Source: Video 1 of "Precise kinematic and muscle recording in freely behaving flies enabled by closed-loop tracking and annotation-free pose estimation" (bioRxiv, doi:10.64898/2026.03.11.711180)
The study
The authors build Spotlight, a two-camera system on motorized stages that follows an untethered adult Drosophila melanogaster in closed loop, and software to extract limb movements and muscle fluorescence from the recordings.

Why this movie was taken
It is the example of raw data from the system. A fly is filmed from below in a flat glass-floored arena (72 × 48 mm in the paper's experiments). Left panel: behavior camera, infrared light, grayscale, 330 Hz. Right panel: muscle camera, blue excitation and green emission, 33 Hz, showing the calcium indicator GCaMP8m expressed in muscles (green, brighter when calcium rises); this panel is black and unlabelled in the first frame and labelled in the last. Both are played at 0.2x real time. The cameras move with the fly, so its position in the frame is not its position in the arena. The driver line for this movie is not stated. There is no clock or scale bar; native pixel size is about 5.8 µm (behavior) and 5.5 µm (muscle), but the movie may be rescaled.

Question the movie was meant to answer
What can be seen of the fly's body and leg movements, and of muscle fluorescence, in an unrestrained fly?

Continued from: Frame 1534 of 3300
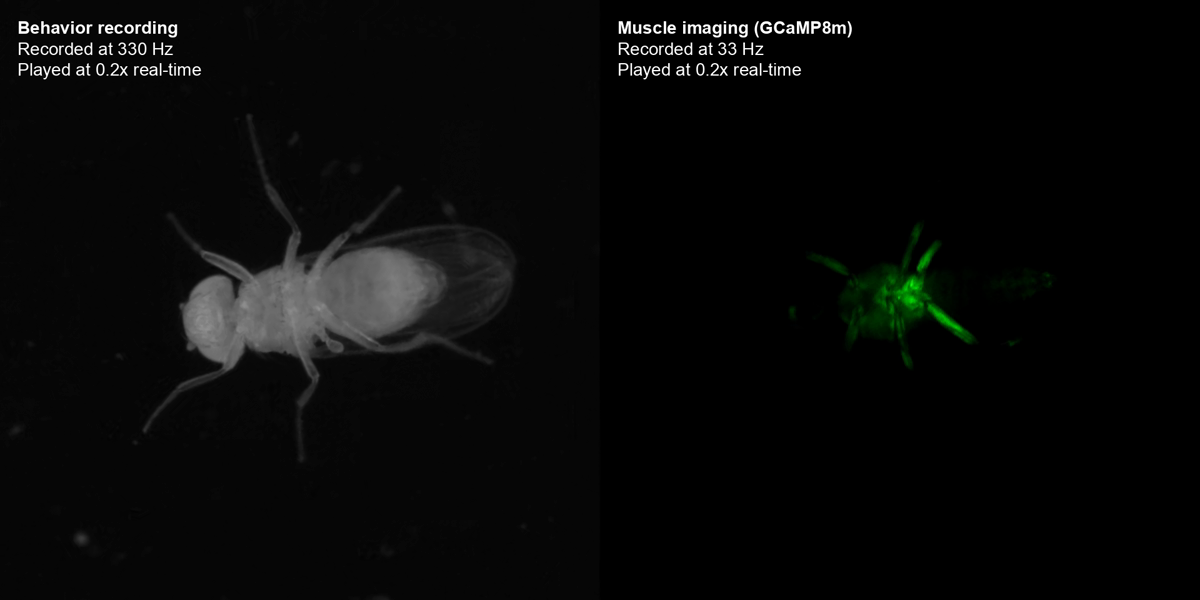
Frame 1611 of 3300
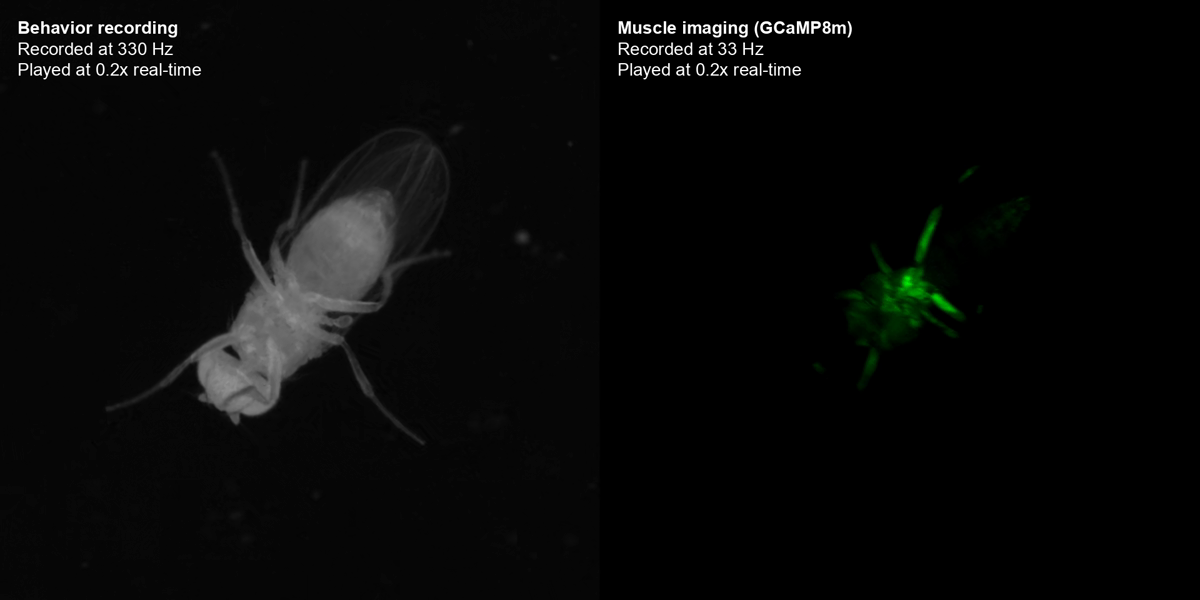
The fly keeps turning the same way on a clear alternating tripod gait, coming round about 20-25 degrees in small increments before a quicker swing of about 15-20. The inner front, outer middle and inner hind legs reach forward together while the other three lie back, then the sets exchange. Matching poses recur about every 25 frames, roughly 0.08 s if each movie frame is one behavior frame, so the fly has probably quickened its stepping from the earlier 35-frame stride. The inner front leg tucks beside the head once per cycle. Coupled leg circuits apparently preserve tripod timing while a descending bias makes the two sides step unequally.

GCaMP8m keeps both hind femora bright through successive cycles, consistent with repeated recruitment, with calcium possibly outlasting a stride this short. Apparent step-phase links need caution: in the latest muscle image the inner front leg is still extended, although the behavior view shows it tucked, so the slower camera is behind by a substantial part of a step.

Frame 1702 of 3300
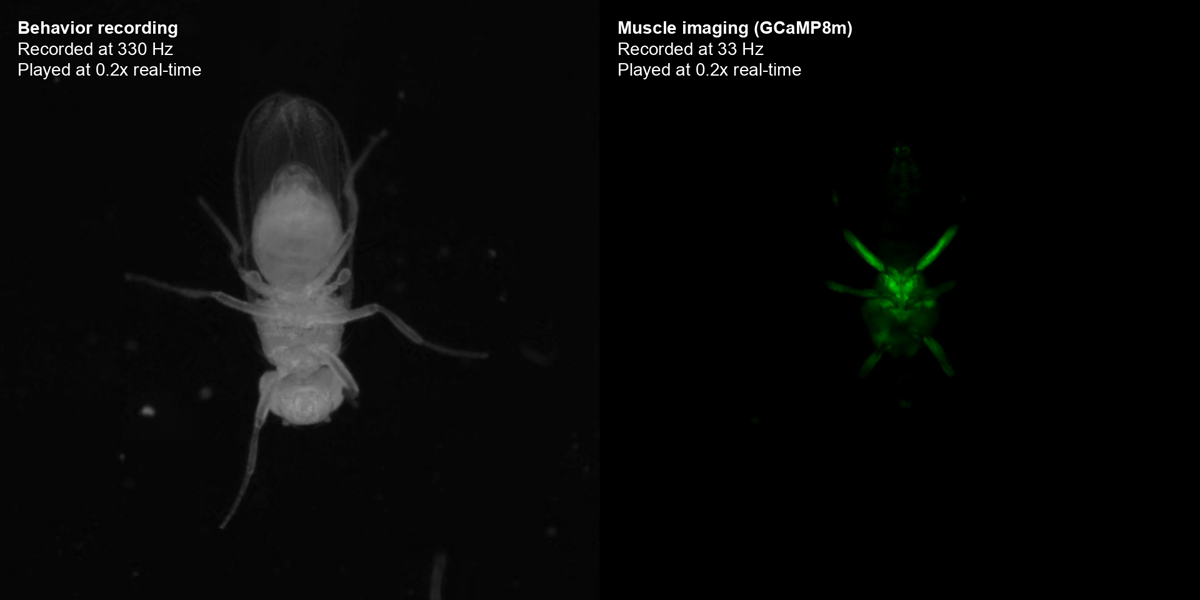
The fly ends its long turn and goes over to nearly straight walking without breaking its tripod rhythm. Its heading comes round about 10 degrees in the first steps, swings quickly by about 25 more the same way, then changes by only about 5 while floor specks slip rearward past the head. Tripod sets alternate throughout: outer front, inner middle and outer hind legs reach forward together, then the other three. Matching poses recur about every 30 frames, roughly 0.09 s on the same frame assumption, close to the previous stride. The descending turn bias has probably faded while the stepping rhythm continued.

GCaMP8m stays bright in both hind femora, but the two look more alike during straight walking, as expected if left and right muscles are recruited more equally. The more symmetric view could also contribute. One muscle-camera interval spans about a third of this stride, so the evenness may partly reflect averaging and slow calcium decay.

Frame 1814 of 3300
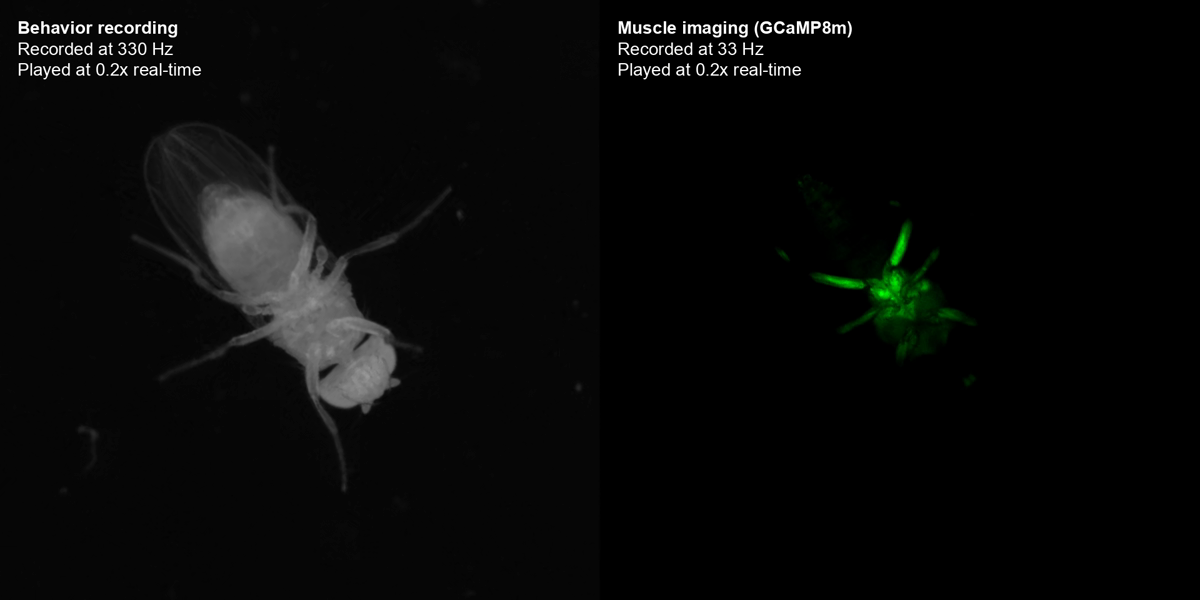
The fly walks forward while turning about 35 degrees toward the side of the front leg that starts tucked. It holds its heading briefly, swings about 10 degrees, holds again, jumps 15-20 more, then drifts slightly round. Unlike some earlier pivots, this turn comes without obvious braking: a fibre on the glass passes steadily from ahead of the head to behind the wings. The hind legs keep exchanging roles, and similar poses recur at intervals that fit two of the earlier strides, so a brief descending bias probably acts on an intact stepping rhythm. In other work such forward-moving turns, called swerves, rely more on longer outer strides than pivots do (PMC12778575).

GCaMP8m in the outer hind femur covers a longer segment when that leg trails and a shorter one when drawn forward, twice over, but its brightness per area barely changes. Most of the apparent modulation is therefore the femur tilting toward and away from the glass. The inner femur stays bright throughout. Calcium that outlasts a stride of less than 0.1 s would smooth out any real alternation. The fibre also glows beside the legs, but is not muscle.

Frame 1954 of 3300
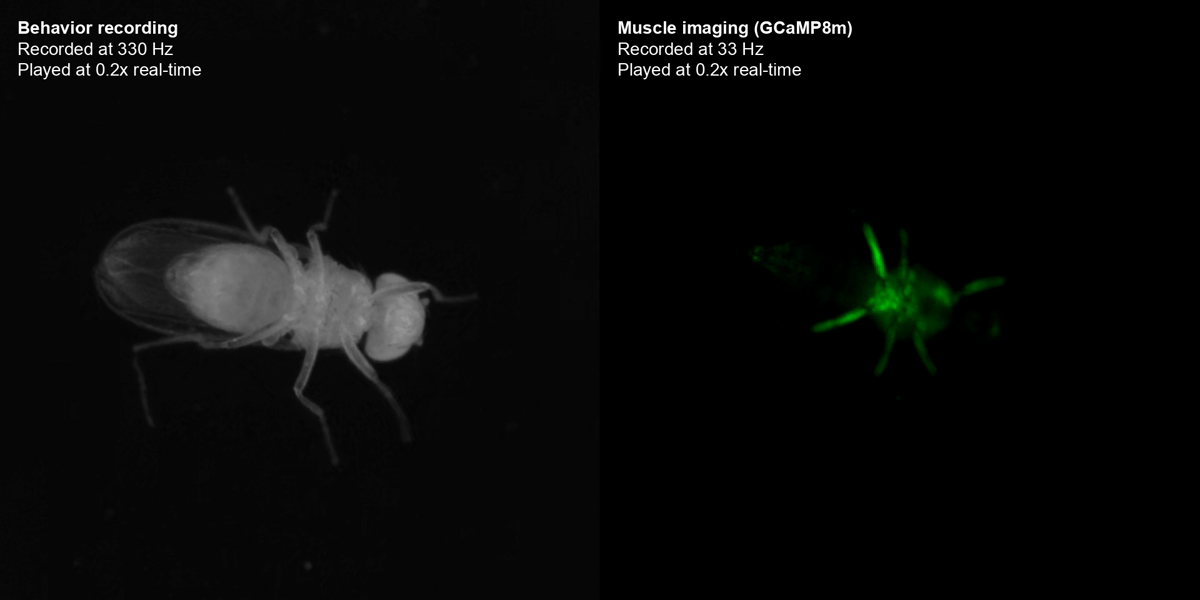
The fly keeps walking while its turn builds gradually, then sharpens. Its heading drifts about 25 degrees toward the side of the front leg tucked at the start, then begins a quicker swing of about 10 more as the interval ends. During the drift, nearly the same pose returns about every 30 frames, roughly 0.09 s, while glass debris slips rearward, so the stepping rhythm stays fast and even. In the swing the outer legs are spread wide and the inner middle and hind legs are drawn closer, as expected if outer steps lengthen and inner ones shorten. In other work one descending cell type lengthens outer strides and another shortens inner ones (PMC12778575), so a shift in their balance could turn the drift into a swing.

GCaMP8m in the outer hind femur is longest when trailing and shortest when the leg is drawn forward, while its brightness per area differs by less than a tenth, so step-phase modulation is at most slight. The inner hind femur stays bright throughout. The reaching inner front leg and its base end brighter, consistent with recruitment for the turn, though the muscle image still lags the body slightly.

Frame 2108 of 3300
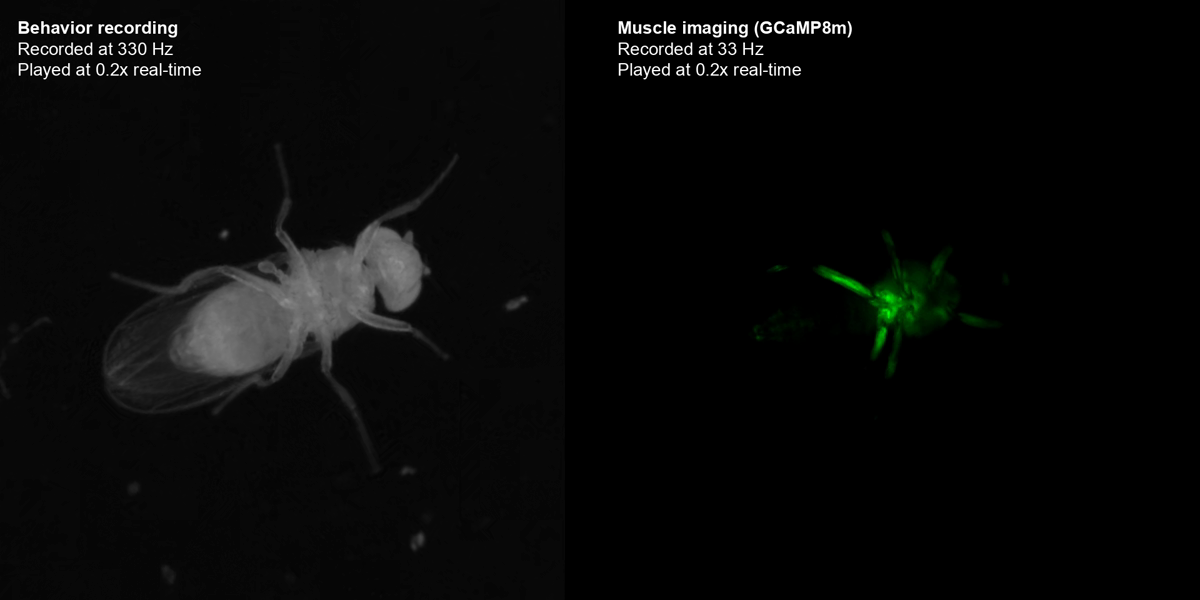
The fly interrupts its turning with nearly straight walking, then turns the same way again without visibly stopping. Its heading finishes the earlier swing with 10-15 degrees more, wavers by less than 10 while a glass fibre passes from ahead of the head to behind the hind legs, then swings about 20 degrees. Floor specks still slip rearward during that swing, so a descending bias was probably added to ongoing stepping, as in the earlier turn without braking. Stride timing stays near 31 frames. The outer hind leg trails during the straight run and ends folded in, while the inner one goes from folded to trailing.

GCaMP8m stays bright in both hind femora along the straight stretch, consistent with recruitment on both sides. The outer femur is about a tenth brighter when trailing than when folded, but the inner one is, if anything, slightly brighter when folded, so the two sides do not share one step-phase rule. The front legs are dim in this swing, which weakens the earlier link between inner front-leg brightening and turning, although the latest muscle image shows the body only partway round.

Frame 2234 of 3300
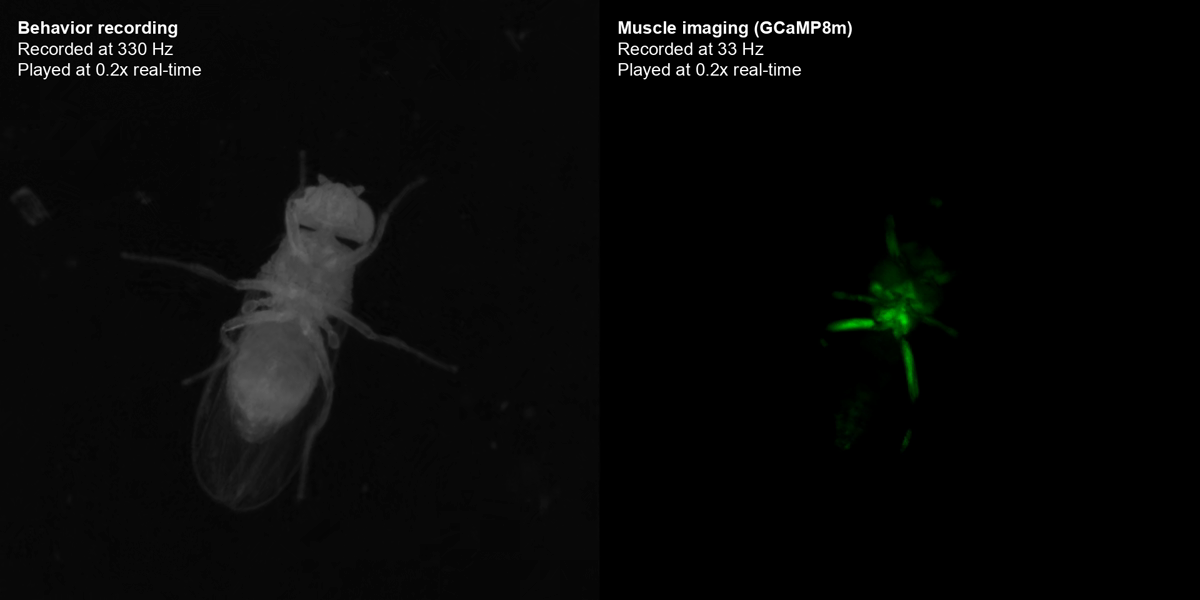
The fly keeps turning the same way by about 50 degrees, mixing quick swings with small steps: nearly 20 degrees at first, then about 5 at a time over several strides, then about 15 in a final swing. A glass fibre passes from ahead of the head to beside the hind legs early on, so the turn again rides on forward walking. Tripod coordination survives: the inner front leg tucks while the outer middle and inner hind legs trail, then the other set lies back. Similar poses return at intervals that fit a stride of about 30 frames, though slower stepping cannot be excluded. A descending bias that varies in strength over an intact rhythm would explain this.

GCaMP8m repeats the contrast between hind femora. The outer one is long and bright when trailing, short and dim when folded, and long again at the end, supporting step-phase modulation. The inner one stays bright even when folded, so activation or calcium decay is probably prolonged there. The front legs stay much dimmer, so turning need not brighten them strongly.

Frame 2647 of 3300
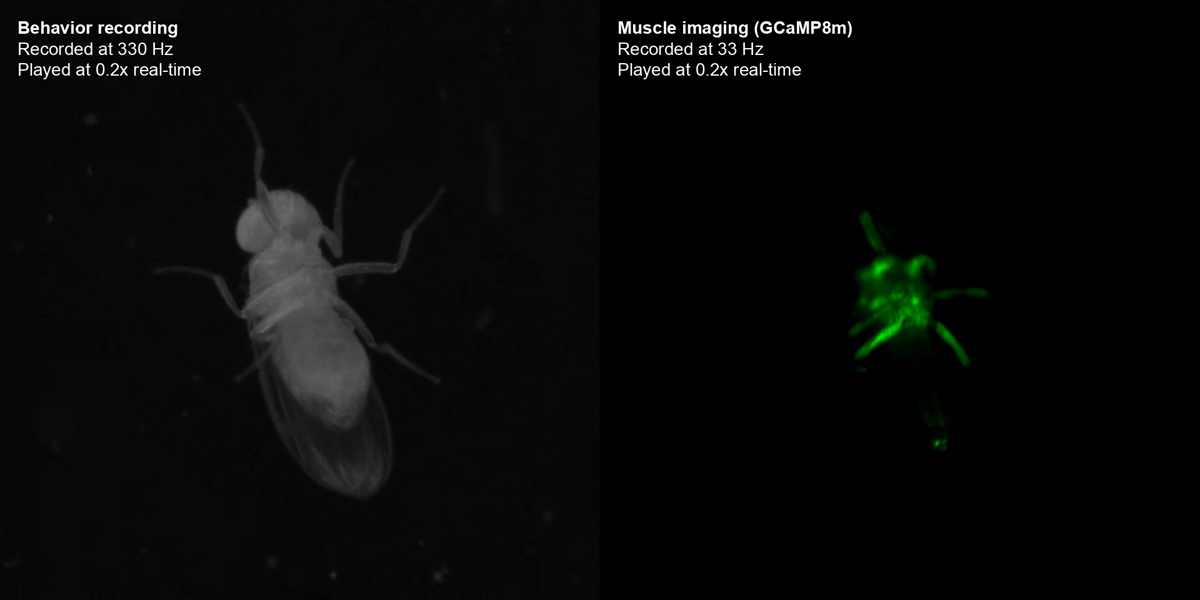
The fly meets a boundary, probably the arena wall, hesitates there and turns away. It walks toward a long, straight strip while rotating about 20 degrees toward it, until near frame 2353 the front leg on that side reaches out with its tarsus at the edge. It then backs off and pitches nose-up, with the antennae hidden and the mouthparts at the leading edge of the head. For about 100 frames its heading wavers, 15-20 degrees away and back, and the near front tarsus reaches the edge again around frame 2449. Only then does it leave, swinging more than 40 degrees within about 40 frames and walking off with a further 20 degrees of turn. At the end forward travel stops and the body begins to roll. In other work, obstacles trigger retreat through moonwalker descending neurons (PMC7710706). Touch or taste neurons in the tarsus could feed such a circuit, though vision would also fit this single encounter.

GCaMP8m in the near front leg brightens as it folds after the first contact; both front coxae then stay about twice as bright as before while the fly is pitched up, and fall as it levels out. The hind femora are bright too, the usually dimmer one most, and rear leg bases stay bright. Recruitment to raise and brace the body fits, but pitch also exposes the coxae lengthwise. Earlier, about 40 frames lack front-leg signal only because the muscle view is cut off there.

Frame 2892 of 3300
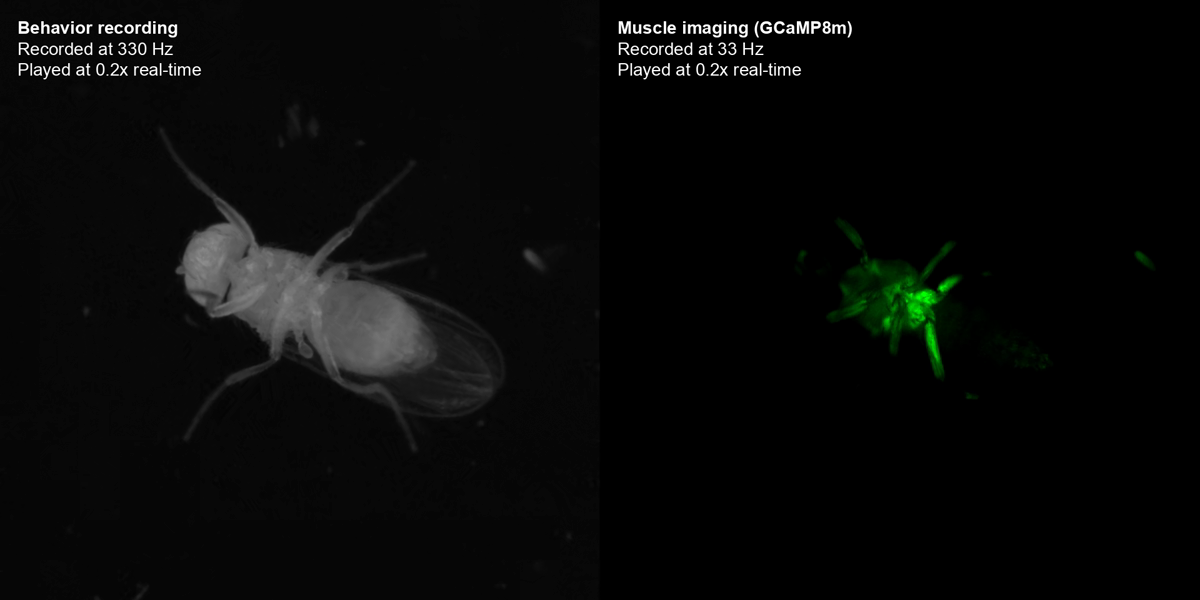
The fly first backs up with its trunk rolled to one side, then walks on along a turning path of about 45-50 degrees. Debris shows it retreating by about a third of its body length over the first 40 frames, while one eye turns into view, the abdomen tips over and the inner front and middle legs bunch beside the head. Its heading swings about 30 degrees during this roll, comes back by nearly 15 as it levels and walks forward, and nearly holds. A second, shorter tilt accompanies a quick swing of about 25 degrees, with the fly advancing steadily again once it levels. Twice, then, a turn coincides with loss of the level posture, perhaps because legs are repositioned while others carry the trunk unevenly. The outer hind leg trails after the second swing, then folds as the inner one reaches back.

GCaMP8m is strong in the front-leg bases, especially on the inner side, during the first roll and again during the second tilt, and falls to the usual low level each time the fly levels. The hind femora do the opposite in the first roll, dimming and then recovering. This pairing suggests load or drive moving to the front legs when the body tips, but roll and pitch also change which segments face the camera. Both hind femora end similarly bright.

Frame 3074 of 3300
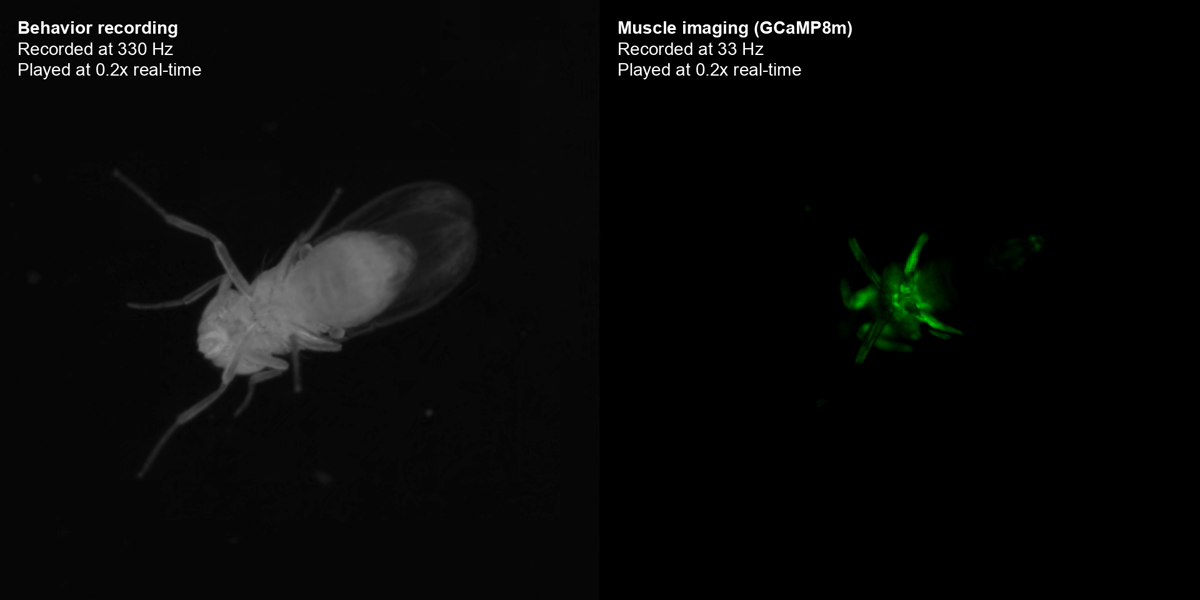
The fly continues turning the same way by about 50 degrees, again in bursts, and near the end halts and raises the front of its body. It first holds its heading while the outer hind leg goes from folded to trailing, swings about 30 degrees, and nearly holds again. From about frame 3030 it steps slightly backward and stops. The antennae then disappear, the neck gap closes, the mouthparts move to the leading edge of the head, and the thorax is foreshortened, so the body is pitched nose-up. Front and middle legs on both sides reach forward and the hind legs are drawn in. A swing of 15-20 degrees follows almost on the spot, with the inner middle and hind legs bunched. The same posture appeared in an earlier open-floor retreat and at the wall, so it probably belongs to halting, backing and pivoting rather than to wall contact as such.

GCaMP8m keeps both hind femora bright during the early stepping, the outer one longest when trailing. With the nose-up posture the front coxae roughly double in brightness, while the hind femora change little and the rear leg bases fall by about a sixth. Extra recruitment of front-leg muscles fits better than a simple shift from hind to front, though pitch and focus could contribute.

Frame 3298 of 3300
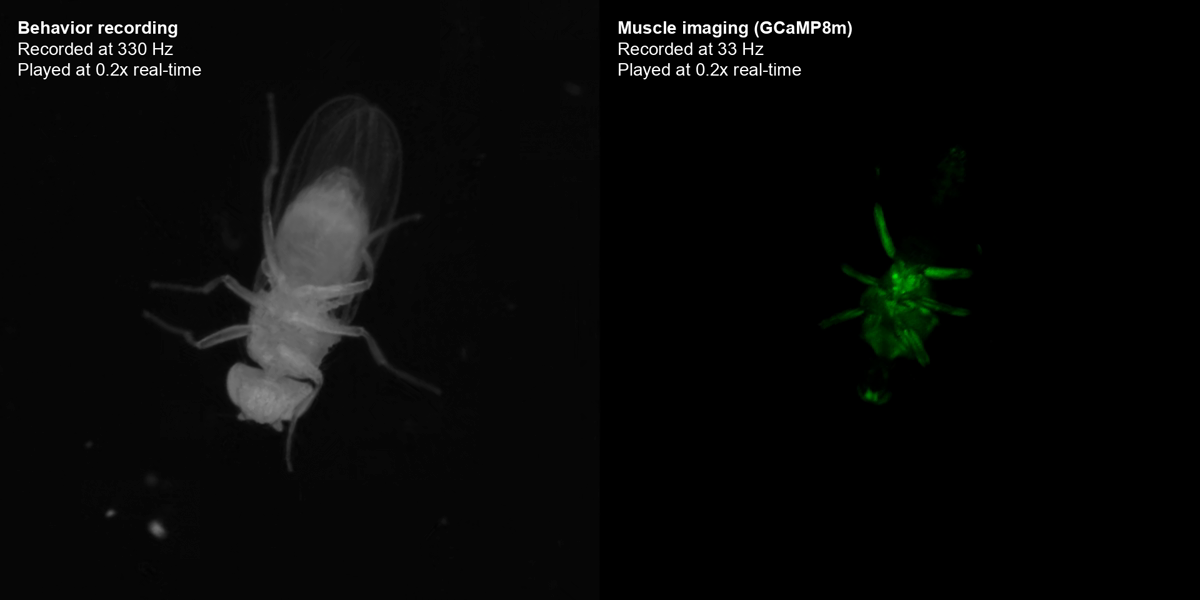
The fly holds its nose-up posture for about another 60 frames, stepping nearly on the spot, then levels and walks on, still turning the same way by about 45 degrees overall. Its heading barely changes at first. It then swings about 25 degrees as the antennae and neck come back into view, drifts back by roughly 10, holds for several leg movements while glass debris slips rearward, and swings about 30 more. That final swing leaves the outer hind leg trailing, the inner one folded, and the outer front leg behind the turning head, probably pushing. The posture thus lasted about a third of a second in all and ended in a turn, as expected if the fly halts, raises its fore-body and re-aims before walking.

GCaMP8m stays high in the front coxae while the posture lasts, then falls by almost half as the fly levels. The hind femora stay about equally bright throughout, and the rear leg bases recover. The front-leg change therefore tracks posture closely. It could reflect muscles holding up the fore-body, but the viewing angle of the coxae reverses at the same time. Limb movement and muscle signal can thus be followed together, while calcium decay, leg tilt and body pitch limit what brightness says about activation.

